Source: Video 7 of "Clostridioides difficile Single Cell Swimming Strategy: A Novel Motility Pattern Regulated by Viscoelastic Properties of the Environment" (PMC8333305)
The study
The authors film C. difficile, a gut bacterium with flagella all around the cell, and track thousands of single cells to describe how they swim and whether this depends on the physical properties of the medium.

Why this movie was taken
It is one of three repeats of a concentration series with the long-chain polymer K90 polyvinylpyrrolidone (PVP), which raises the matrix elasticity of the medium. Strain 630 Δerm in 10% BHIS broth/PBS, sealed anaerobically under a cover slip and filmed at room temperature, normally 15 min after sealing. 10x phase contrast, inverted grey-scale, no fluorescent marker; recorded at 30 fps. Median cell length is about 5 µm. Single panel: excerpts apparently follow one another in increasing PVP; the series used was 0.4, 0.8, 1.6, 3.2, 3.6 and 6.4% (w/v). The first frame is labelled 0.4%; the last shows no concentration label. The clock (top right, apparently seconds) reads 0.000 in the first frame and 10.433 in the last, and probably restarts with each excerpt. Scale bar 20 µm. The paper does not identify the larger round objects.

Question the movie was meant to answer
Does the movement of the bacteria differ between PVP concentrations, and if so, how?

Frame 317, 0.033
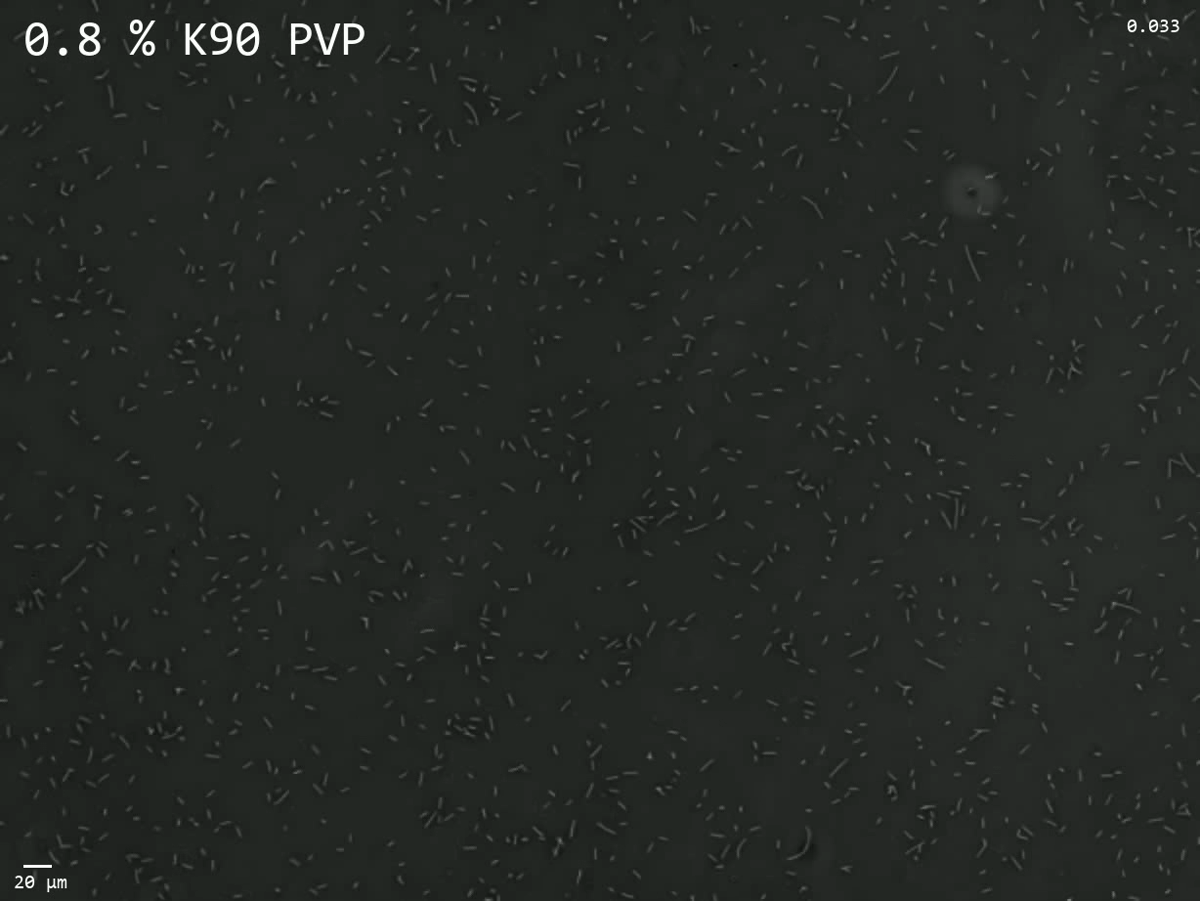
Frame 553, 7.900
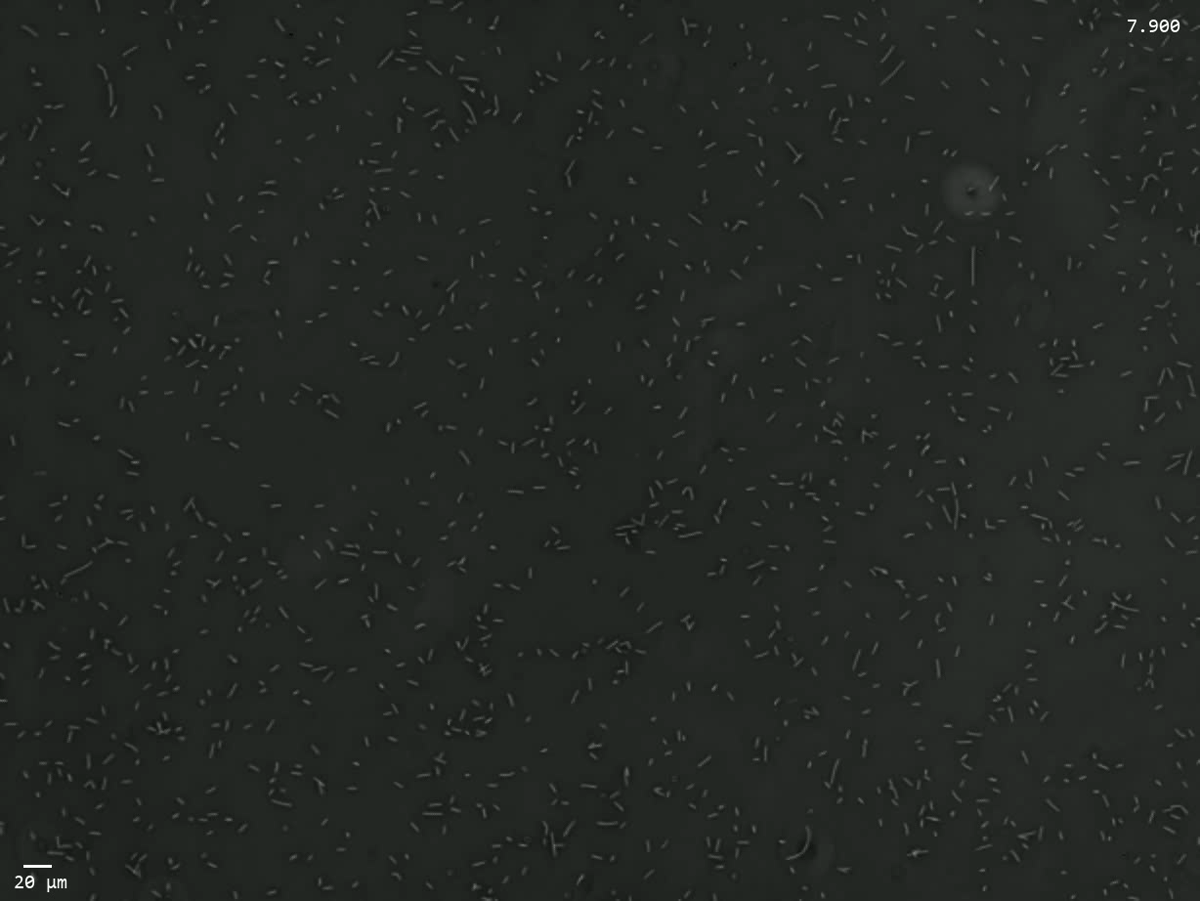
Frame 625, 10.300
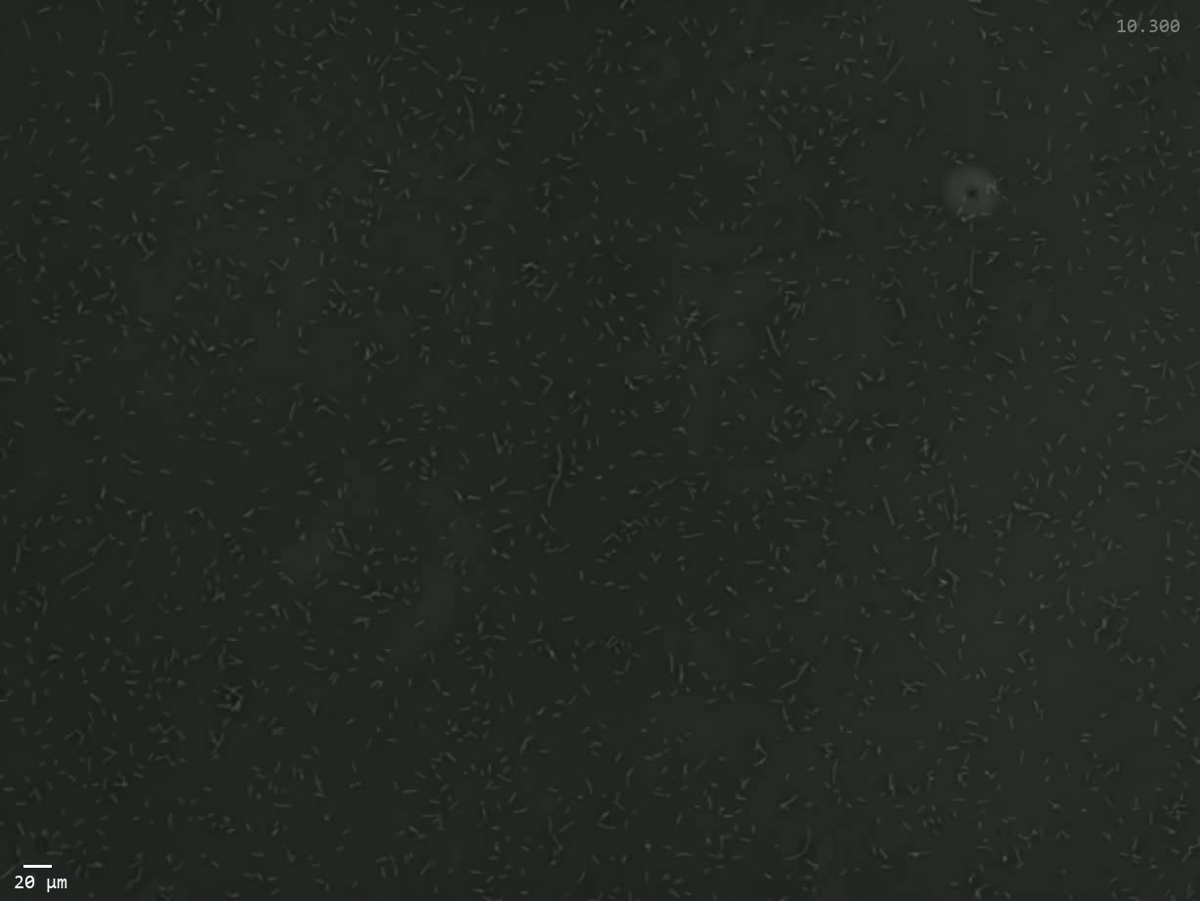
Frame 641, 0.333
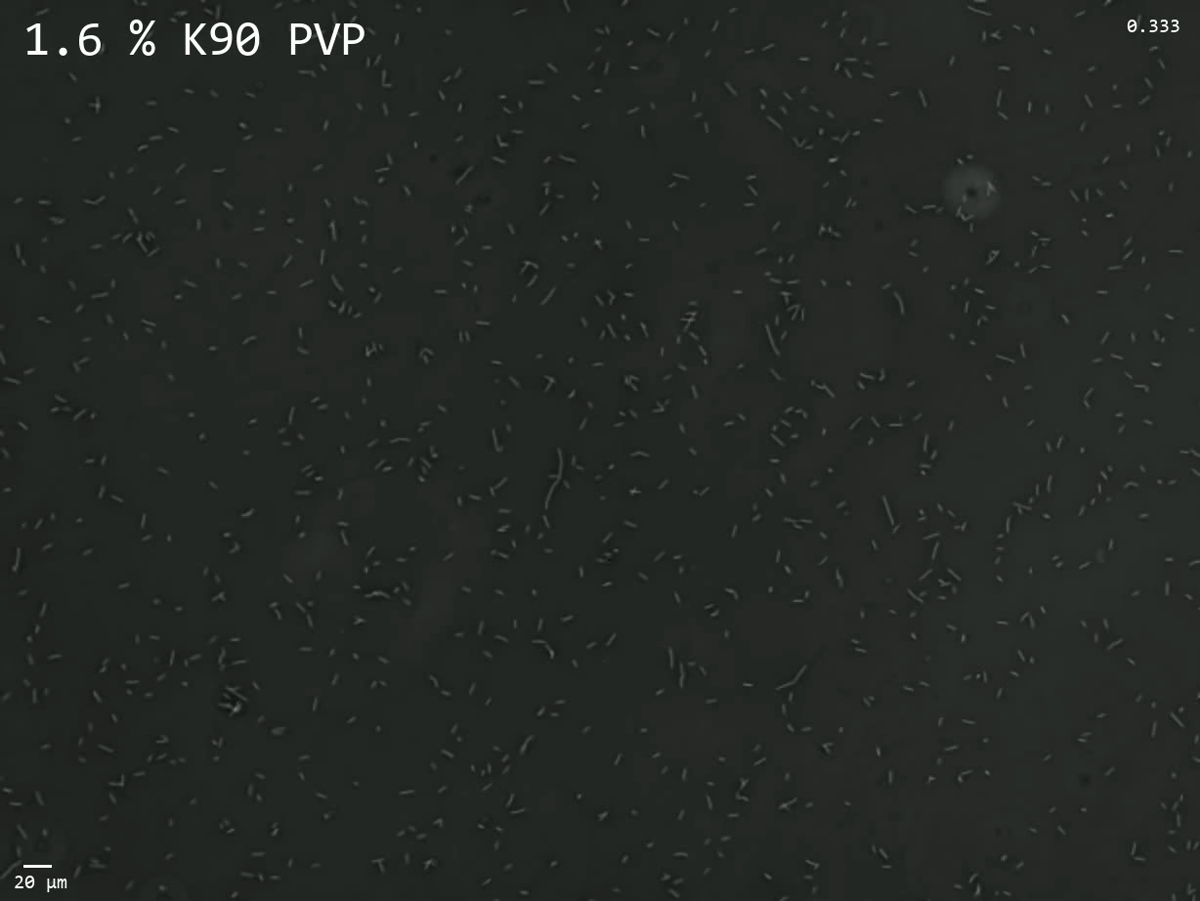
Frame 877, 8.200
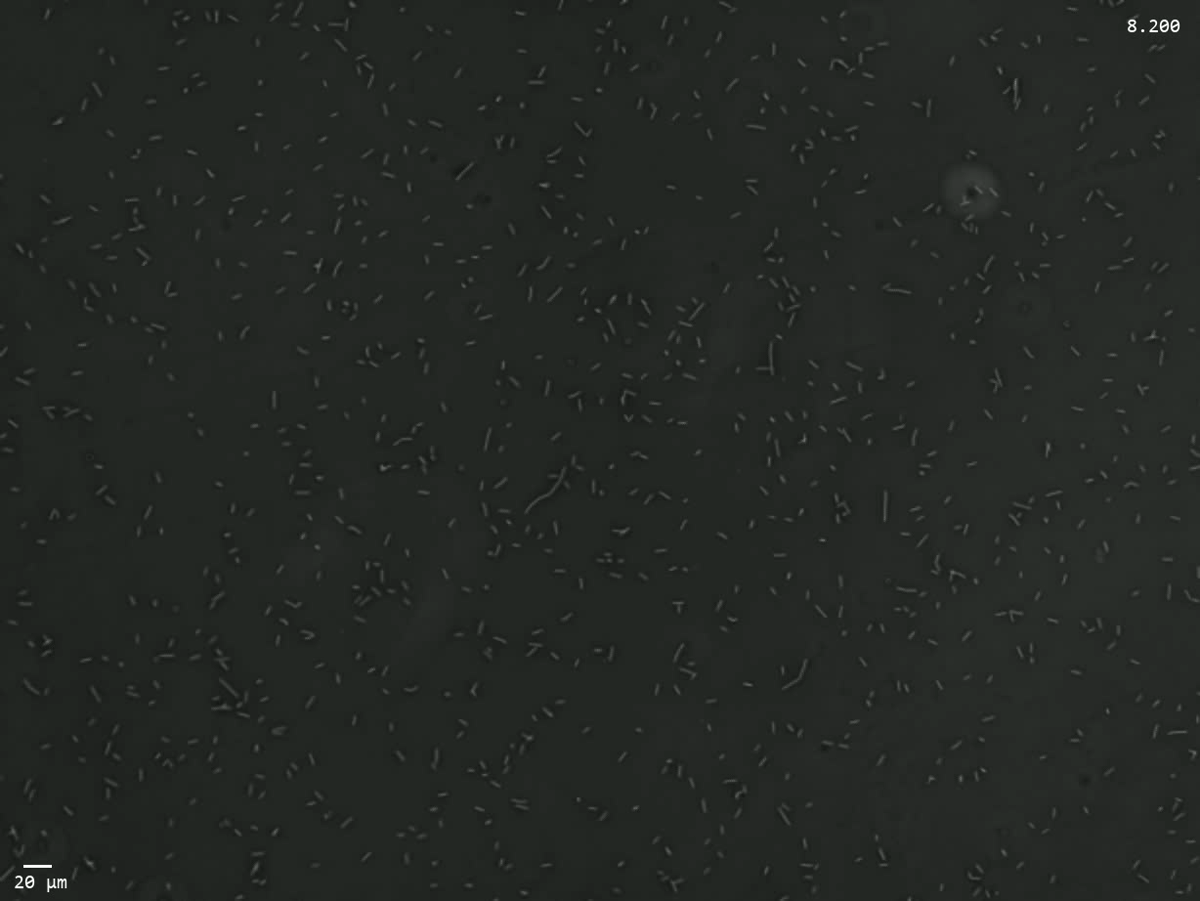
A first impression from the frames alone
Very long cells reverse as one unit, faster than a diffusing switch signal could cross them. Seen: the 27 µm rod slides about 5 µm forward and back along its length with a round trip of little over a second. The 50 µm filament snakes 10 µm or more and returns in a few seconds, without turning round. Short rods at 0.8% also reverse about every half second, so the 27 µm rod keeps a similar period with a larger stroke. Established: in E. coli a diffusing phosphorylated response regulator sets motor direction, and small-protein diffusion over tens of micrometres takes many seconds. Inference: one signal source is unlikely to synchronise motors along such a body. Mechanical coupling through shared bundles, alternating opposing bundles at the two ends, or a faster signal (for example a change in ion-motive force) would fit. If the object is a chain of separate cells, coordination across septa is even harder to explain by a cytoplasmic signal.

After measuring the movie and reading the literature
Very long bacteria reverse about as often as short ones
Most, but not all, of the few very long C. difficile bodies in this film, one about 45 µm long, shuttle back and forth at nearly the same rhythm and speed as ordinary cells; how flagella along one body stay in step is not visible and was not tested.

What could not be tested comes first. How motors on one body stay in step needs labelled flagella, faster imaging and mutants; none is available here. The zero lag between the filament's ends is no substitute, because an inextensible body must move both ends together. The first reader's proposed end-tracking test shares that weakness.

C. difficile swims back and forth without turning, and the observation that two very long bodies do so is correct. At 0.8% PVP a rod about 27 µm long slides 5.5 µm and returns every 1.5 s for six cycles. At 1.6% a filament of 45 µm contour threads 12-18 µm along its own path and back in 3.6-3.9 s, past cells that stay still. The motion is their own: the field as a whole hardly moves and neighbours are uncorrelated.

Across the 0.8 and 1.6% fields of this movie and Video_5, 20 bodies longer than 17 µm were tracked, 18 moved, and 13 had a clear rhythm. Five movers did not, including bodies of 30 and 39 µm, so the statement is about most long bodies, not all. Among rhythmic cells, those over 13 µm had periods 0.87-1.12 times those of cells under 9 µm in five fields from three repeats; four to 19 long cells per field. In the main movie the ratio leans slightly above one. The period itself roughly doubles between 0.8 and 1.6% polymer. Without selecting rhythmic cells, long ones are as fast as or faster than short ones, and reversals are equally sharp in both.

These facts argue indirectly for coordination. Drag should be about three times larger on the longest bodies, so undiminished speed suggests thrust that grows with length, mostly changing sign within about 0.3 s. In E. coli, motors farther from the receptor array switch later, consistent with spread at about 9 µm²/s (PMC7696710); over 27 µm one such source would need about 40 s. Mechanical coupling, alternating end bundles, local arrays or an ion-motive signal remain open. The dependence on polymer and the slow-down before each reversal lean towards mechanics, by inference only.

The source paper reports the reversals, their decline with PVP and the burst after a turn. Its third data set, Supplementary Figures 3 and 4, has no plot of reversal against length. What is left as new is the length comparison and the 27-45 µm examples, which occur in one movie only. Classic filamentous E. coli work could not be opened, so novelty is provisional.

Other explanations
1. Opposing bundles at the two ends alternating in dominance (about 20%). For: the paper finds forward and back runs alike; pauses at the ends. Against: one normal-sized end bundle should drive a 27-45 µm body 2.5-3.5-fold slower, which is not seen; alternation still needs coordination.
2. Local signalling arrays along the body kept together by a fast cell-wide variable such as ion-motive force (about 15%). For: elongated Vibrio swarmers have arrays along the cell (PMC5090175, abstract). Not tested.
3. Elastic recoil from a tether or polymer network (about 12%). For: the rod returns to the same limits; slow-down before and burst after reversal. Against: sustained cycling needs a drive; the filament's strokes are unequal and drift.
4. Partial coordination only (about 5%): the 5 of 18 non-rhythmic long movers would be cells whose motors are out of step. Sticking or focus could also explain them.
5. One long diffusing signal (<5%).
6. Flow, vibration, drift or neighbour pushing (<2%): field-mean velocity rms 0.2-0.45 µm/s against 4.5-6 per cell; pair correlations about 0, though pairs closer than 12 µm are few (14-32) and reach 0.09; axial phase R 0.05 (0.8%) but 0.12 against 0.06 expected at main 1.6%, small and absent in Video_5 1.6% (0.005).
Chain or single cell: no septal dips resolved in the 27 µm rod; 10x optics cannot exclude septa; a kinked long body may be a chain.

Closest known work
Nearest opened apart from the source: PMC7696710 (passages read). Same: timing of switching of several motors on one cell. Differs: E. coli, two bead-reported motors; switching is coordinated but with lags that grow with distance from the polar array (about 9 µm²/s), the distal motor always later. Its reference 1 is Segall 1985 on filamentous E. coli, which I could not open.
Source PMC8333305 (opened): same cells, reversals and PVP effect; no length dependence. Left as new: period and speed against length, and the 27-45 µm examples.
Abstract only, not opened: PMC8440544 (load inhibits switching), PMC7326100 (E. coli body reversal without motor switching), PMC7522084 (forward-backward E. coli), PMC5090175 (arrays along Vibrio swarmers), PMC7940165 (simulated bundles on elongated cells).
From memory, unchecked: Ishihara 1983, Maki 2000 on filamentous E. coli.

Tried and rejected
Global vibration, flow or pushing (rejected). End-to-end lag (zero but uninformative). Fixed-axis projection missed turning short cells (18); replaced by velocity along the instantaneous axis (20). Septa not resolved (34). Video_6 0.8% not usable.
Results against or limiting my reading: my earlier wording implied all long cells; the count is 13 of 18 movers. Rhythmic cells are a selected subset (power >0.45, period <4 s): only 118 of 323 moving short cells at main 0.8% pass, and the 4 s cut truncates the 1.6% distribution (unselected medians 3.7 s short, 3.2 s long). The turning-point threshold omits small strokes. Main-movie period ratios lean above 1 (p = 0.08 twice; rho p = 0.03). Speed advantage of long cells is absent in Video_6.

